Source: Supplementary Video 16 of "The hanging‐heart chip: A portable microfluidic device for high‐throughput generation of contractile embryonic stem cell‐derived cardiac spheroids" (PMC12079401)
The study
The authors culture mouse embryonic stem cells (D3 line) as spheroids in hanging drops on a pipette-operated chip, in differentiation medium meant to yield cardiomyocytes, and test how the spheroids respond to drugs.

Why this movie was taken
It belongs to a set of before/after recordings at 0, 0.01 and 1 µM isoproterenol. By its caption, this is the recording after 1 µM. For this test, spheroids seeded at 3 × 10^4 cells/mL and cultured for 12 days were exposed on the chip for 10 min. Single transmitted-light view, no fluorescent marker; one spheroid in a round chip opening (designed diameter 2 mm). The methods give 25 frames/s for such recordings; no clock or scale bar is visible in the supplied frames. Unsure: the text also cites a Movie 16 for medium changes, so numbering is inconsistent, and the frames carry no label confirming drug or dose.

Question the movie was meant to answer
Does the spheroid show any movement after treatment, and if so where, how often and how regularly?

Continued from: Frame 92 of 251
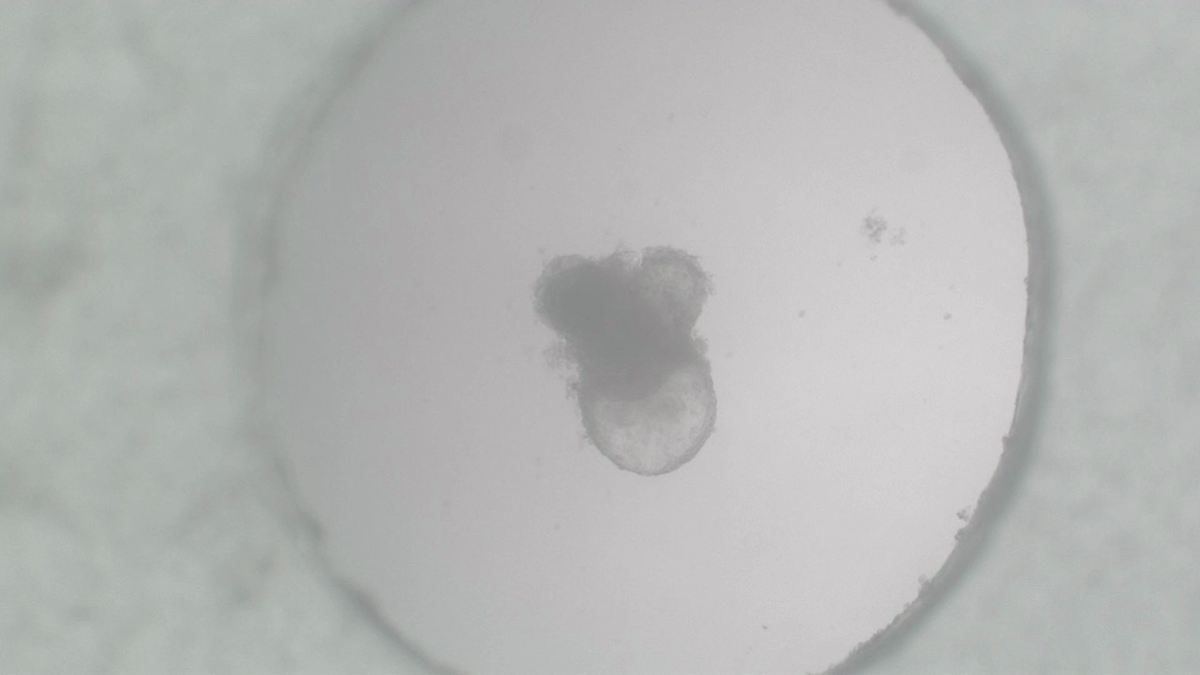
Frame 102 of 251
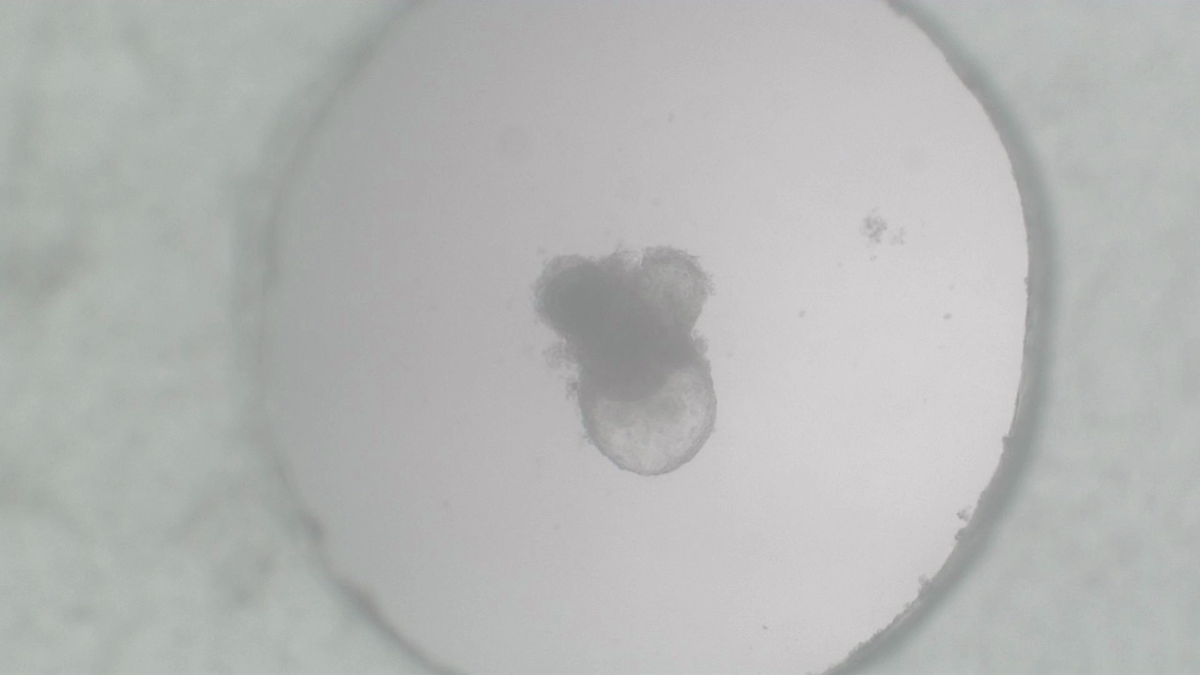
The contractile tissue is now pausing longer than before. Through another 0.4 s (at the stated 25 frames/s), the neck flank, the small lobe and the cyst rim keep their resting positions, yet about 1.5 s have passed since the second beat began, already more than the 1.4 s between the first two. The rhythm is therefore not strictly regular. The tone at the border where the dense mass overlaps the cyst-like lobe largely follows the brightness of the surrounding medium, so it is not a beat.

In pacemaker-like cells, cAMP typically boosts the HCN "funny" current and speeds calcium cycling, shortening diastole. A lengthening pause is the opposite of what that predicts. The pacing cells may be firing less steadily, or an impulse may have failed to spread to the contracting patch; the frames cannot separate these.

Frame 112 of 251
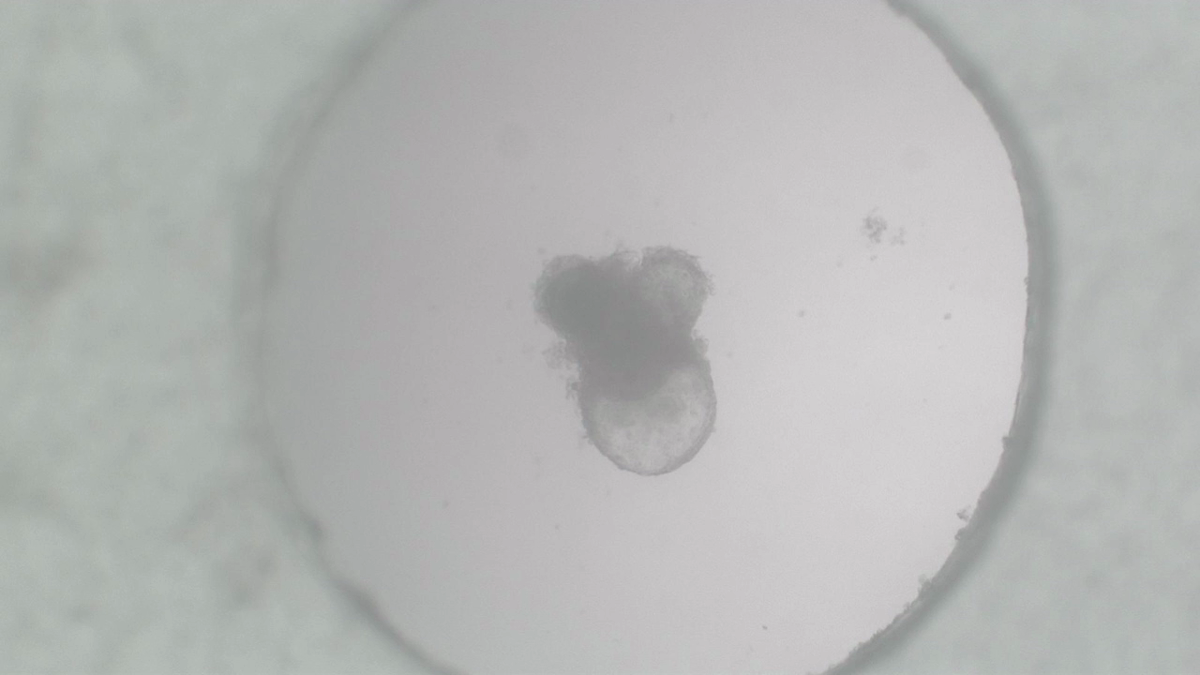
The contractile tissue stays relaxed for another 0.4 s at the stated 25 frames/s, and the pause keeps growing. The neck flank, small lobe and cyst rim hold their resting positions, and the loose debris stays put. Tone at the overlap between dense mass and cyst-like lobe varies again, but no wall moves with it.

About 1.9 s have now passed since the second beat began, nearly half a second longer than the first interval. Either the pacing cells have slowed after two closer beats, or the tissue fires in pairs separated by longer rests; burst-like firing occurs in some stem-cell-derived heart cultures. Weak shortening buried in the opaque mass could escape notice, but both earlier beats moved the outer walls, so a beat of ordinary strength should have shown.

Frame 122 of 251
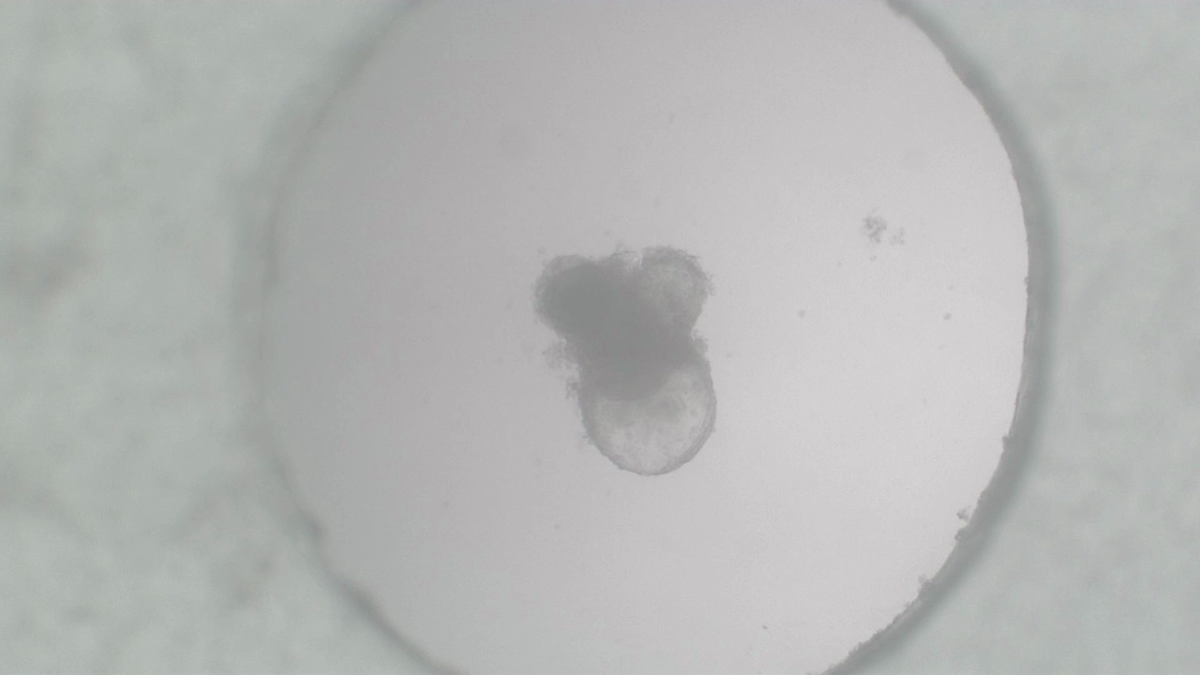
The contractile patch ends its long pause with a third beat. From about 4.6 s, the flank beside the neck pulls inward by about 2.7 µm, the small lobe is drawn toward the dense mass by about 1.4 µm, and both recoil within roughly 0.25 s. The place, direction and size match the second beat, so rest has neither weakened the patch nor visibly strengthened it.

The lobe's opposite wall moves less than about 0.6 µm. If the lobe is fluid-filled, its nearly incompressible contents must be accommodated elsewhere, perhaps by a slight bulge along the viewing direction. The large movement beside the neck and weak movement far from it suggest that the muscle lies near the neck and tugs passively on the rest of the cyst wall.

This beat follows the second by about 2.0 s, against 1.4 s for the first interval, so the pace has slowed to about 0.5 per second.

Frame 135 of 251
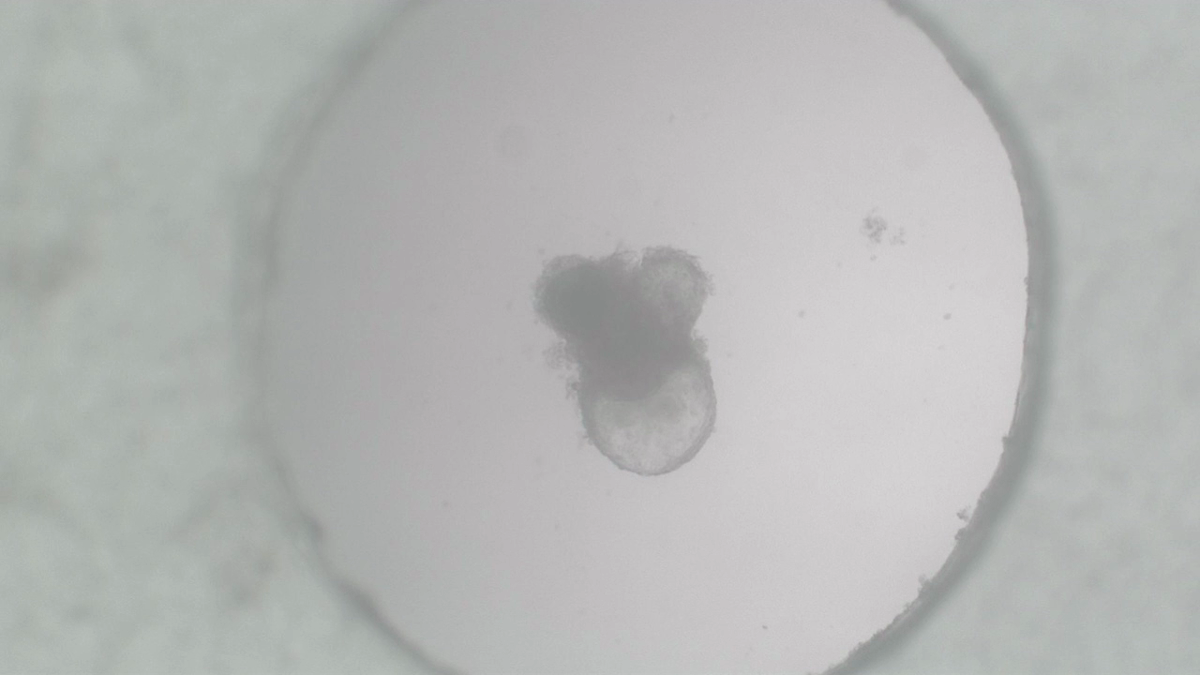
The contractile tissue rests after its third beat. Over another 0.52 s (at the stated 25 frames/s), the neck flank, the small lobe and the cyst rim hold their relaxed positions, and the loose debris stays in place.

About 0.8 s have passed since that beat began. Being suspended in a drop, the body probably has no stiff substrate to hold it out, so the walls return to shape after each beat through the elasticity of the tissue and the fluid pressure of the cyst. Their steady resting outline suggests that diastolic calcium falls low enough for full relaxation each time. The next interval will show whether the pace has settled near 0.5 per second or is still drifting; isoproterenol's contribution stays unreadable without the same tissue's drug-free rhythm.

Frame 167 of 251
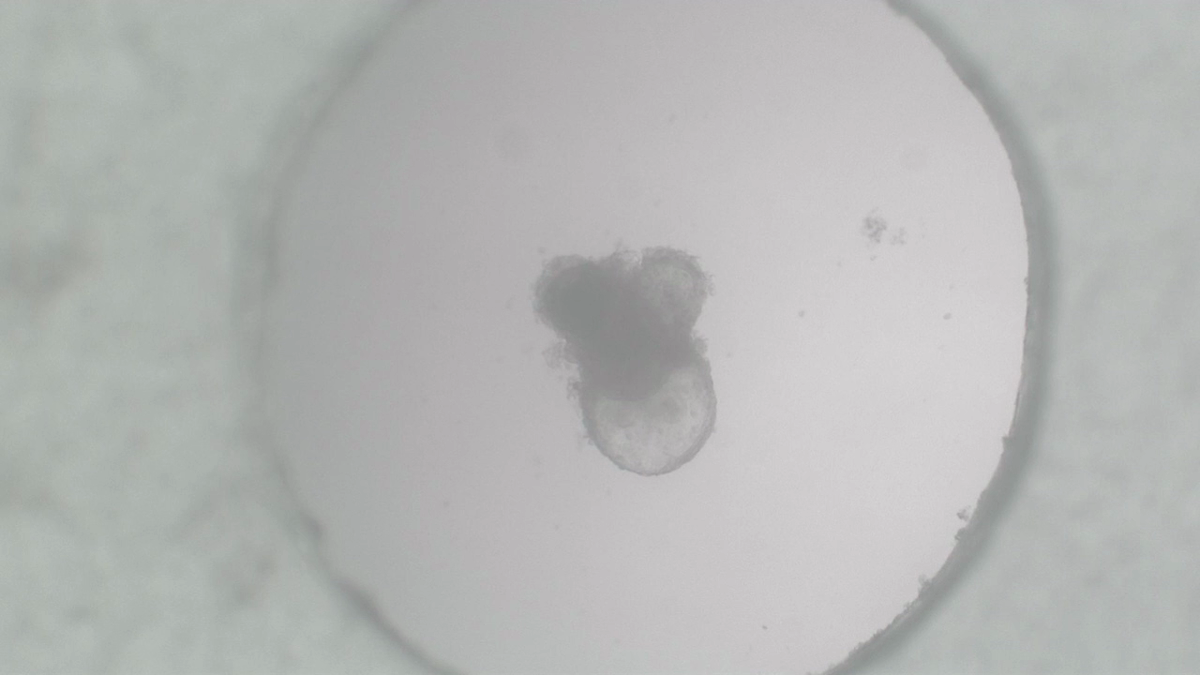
The contractile patch beats a fourth time, after resting through most of this 1.3 s stretch (at the stated 25 frames/s). At about 6.5 s, the flank beside the neck jumps inward, reaching about 2.6 µm, while the small lobe is again pulled toward the dense mass by about 1.6 µm. The last frame of the stretch catches the tissue still mostly shortened, with the neck flank pulled in.

The movement repeats the earlier beats in place, direction and size, as expected when one coupled patch is excited all at once from the same pacing cells. This beat follows the third by about 1.9 s, close to the 2.0 s before it, so the rhythm appears to have steadied near 0.5 per second after the shorter first interval. That is slow for tissue whose pacemaker-like cells are being driven through β-adrenergic receptors, if they are.

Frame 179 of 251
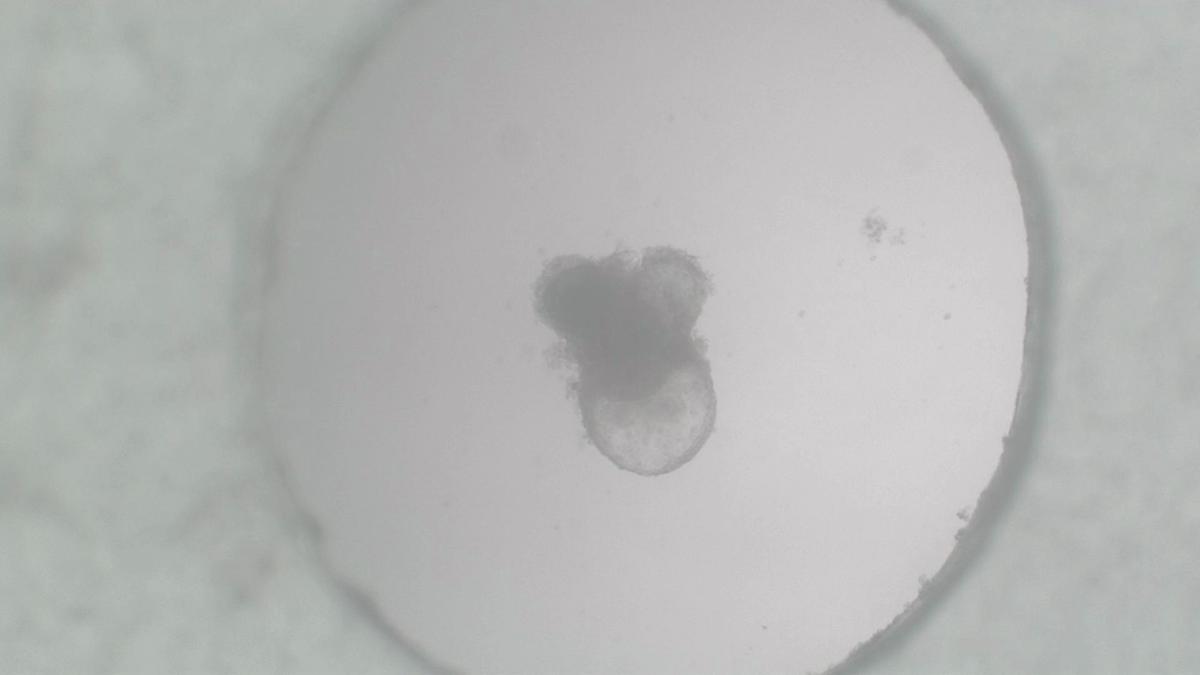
The contractile patch relaxes from its fourth beat and then rests. The neck flank and the small lobe recoil within the first few frames of this 0.48 s stretch (at the stated 25 frames/s), and the outline regains its resting shape. The dense mass looks slightly paler where it overlaps the cyst-like lobe, but its tone largely follows the surrounding medium, and that border does not move.

The patch thus completes each beat cleanly at about 0.5 per second. Too little drug is an unlikely reason for so slow a pace if the caption is right. In embryoid bodies made from a D3-derived line, older and attached to electrodes, 1 µM isoproterenol raised beating from about 3.9 to 5.7 per second (PMC3732289). Sparse pacemaker-like cells, few β-adrenergic receptors, cooling or receptor desensitization could each hold this body below that range; the frames do not separate them.

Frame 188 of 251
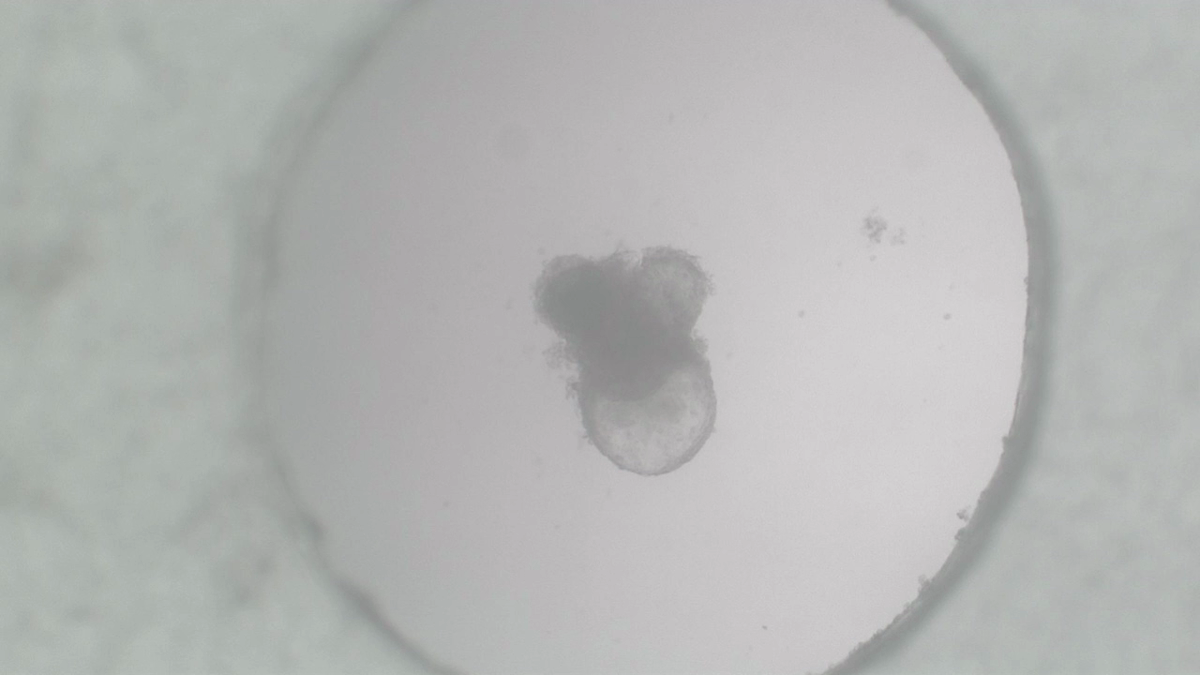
The contractile tissue rests for another 0.36 s at the stated 25 frames/s. The neck flank, the small lobe and the cyst rim keep their relaxed positions, with no extra or weakened beat between the regular ones.

About 1.0 s has passed since the fourth beat began, roughly halfway through the 1.9 to 2.0 s cycle of the last two intervals. The absence of small twitches in between matters: catecholamine stimulation can overload heart cells with calcium and provoke spontaneous release and premature beats, and nothing of that kind moves the walls here. Electrical events too weak to shorten the tissue would stay invisible.

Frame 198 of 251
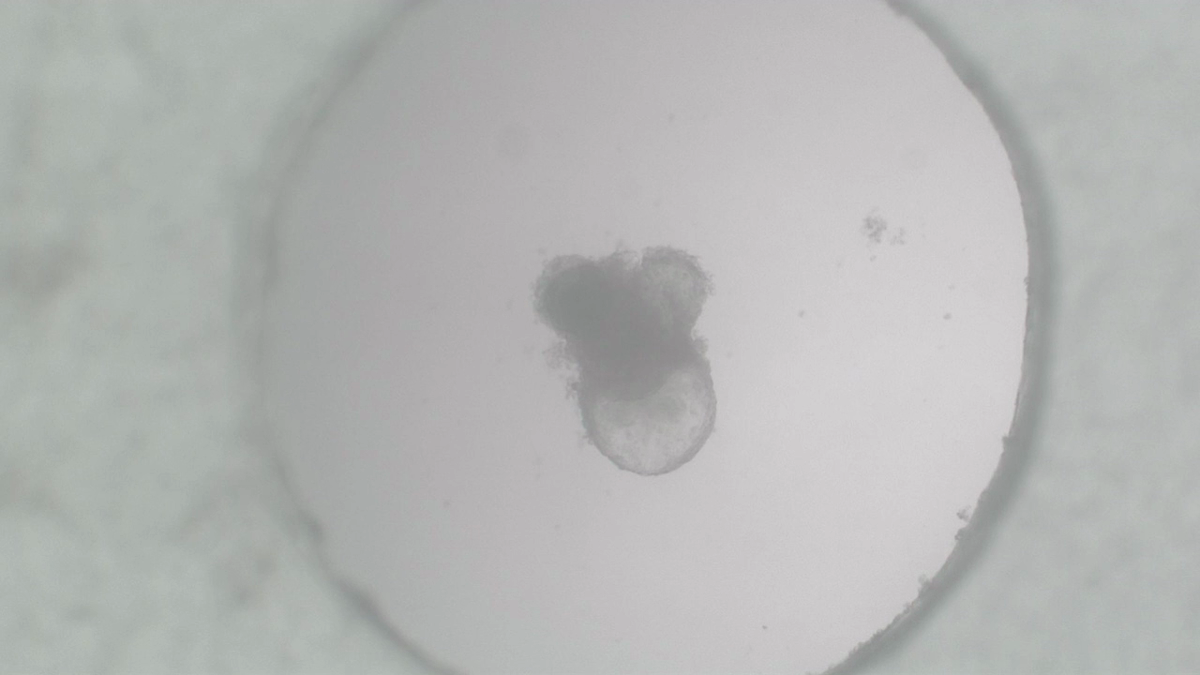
The contractile tissue stays relaxed for another 0.4 s at the stated 25 frames/s. The neck flank, small lobe and cyst rim hold their resting positions, and the free debris stays in place.

About 1.4 s have passed since the fourth beat began, equal to the shortest interval seen, yet no new beat has come. The pacing cells are therefore keeping to the longer cycle of about 2 s rather than returning to the quicker start. The ragged cells attached beside the neck, which ride inward with the wall at each beat, are also still, confirming that the patch beneath them is at rest.

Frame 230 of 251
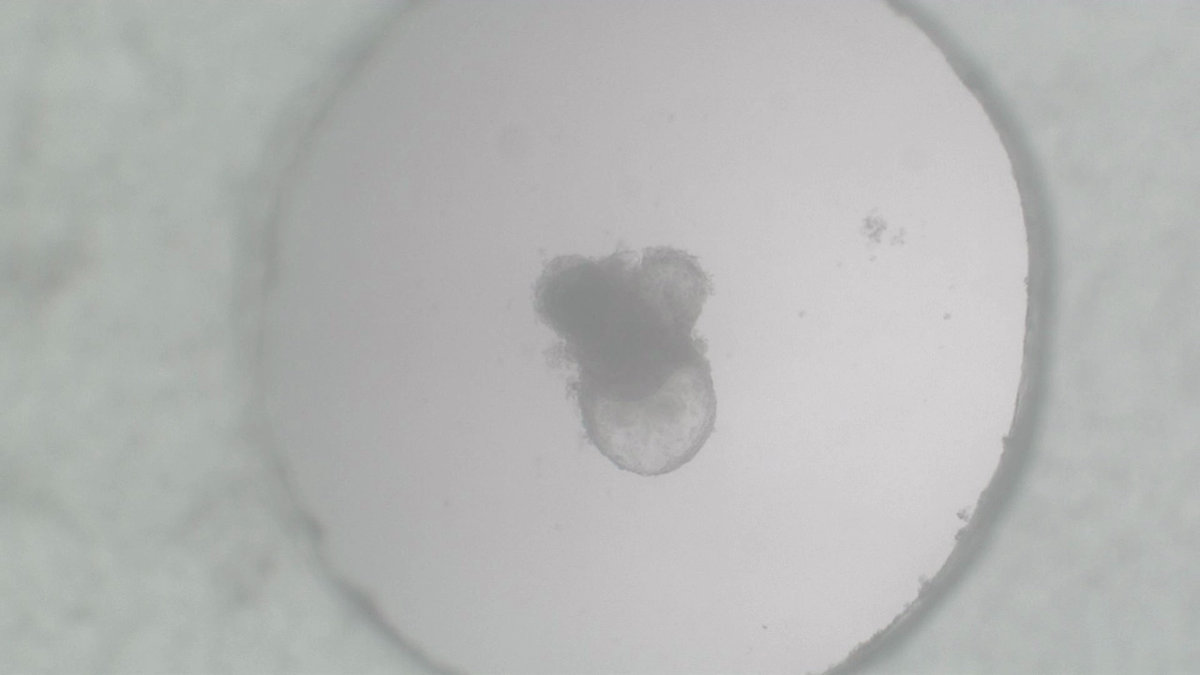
The contractile patch beats a fifth time. At about 8.5 s (at the stated 25 frames/s), the flank beside the neck is drawn inward by about 2.5 µm and the small lobe moves toward the dense mass by about 1.6 µm; both recoil within roughly 0.3 s, and the tissue rests through the remainder of this 1.3 s stretch.

The interval since the fourth beat is about 1.9 s. With 2.0 and 1.9 s before it, the last three cycles agree within a few percent, so a single dominant pacemaker probably sets the rhythm, and the shorter first interval is the exception. Beat size has hardly changed since the second beat, so the patch shows no sign of fatigue or of a growing inotropic effect during the recording. At about 0.5 per second, a steady, slow rhythm fits poorly with strong β-adrenergic acceleration, although the tissue's own drug-free rate is needed to judge that.

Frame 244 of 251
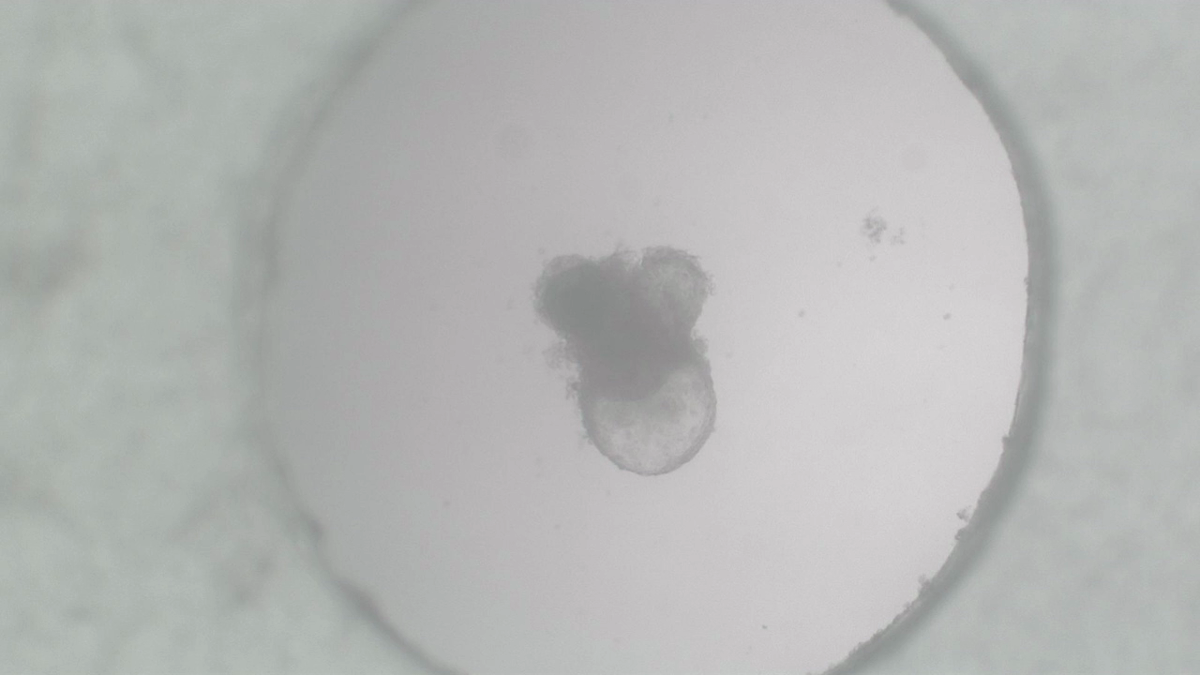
The contractile tissue rests after its fifth beat, for another 0.56 s at the stated 25 frames/s. The neck flank, the small lobe and the cyst rim keep their relaxed positions, and about 1.3 s have passed since that beat began, well inside the settled cycle of about 1.9 s.

Cooling is one possible reason for the slow pace. Pacemaker currents and calcium cycling slow below body temperature; in human stem-cell-derived heart cells, beating rate fell with temperature and stopped near 20 °C (PMC10098744). The recording temperature is not given here, and a spheroid taken from the incubator for filming could cool in minutes. Few pacemaker-like cells or a weak β-adrenergic response remain equally possible.

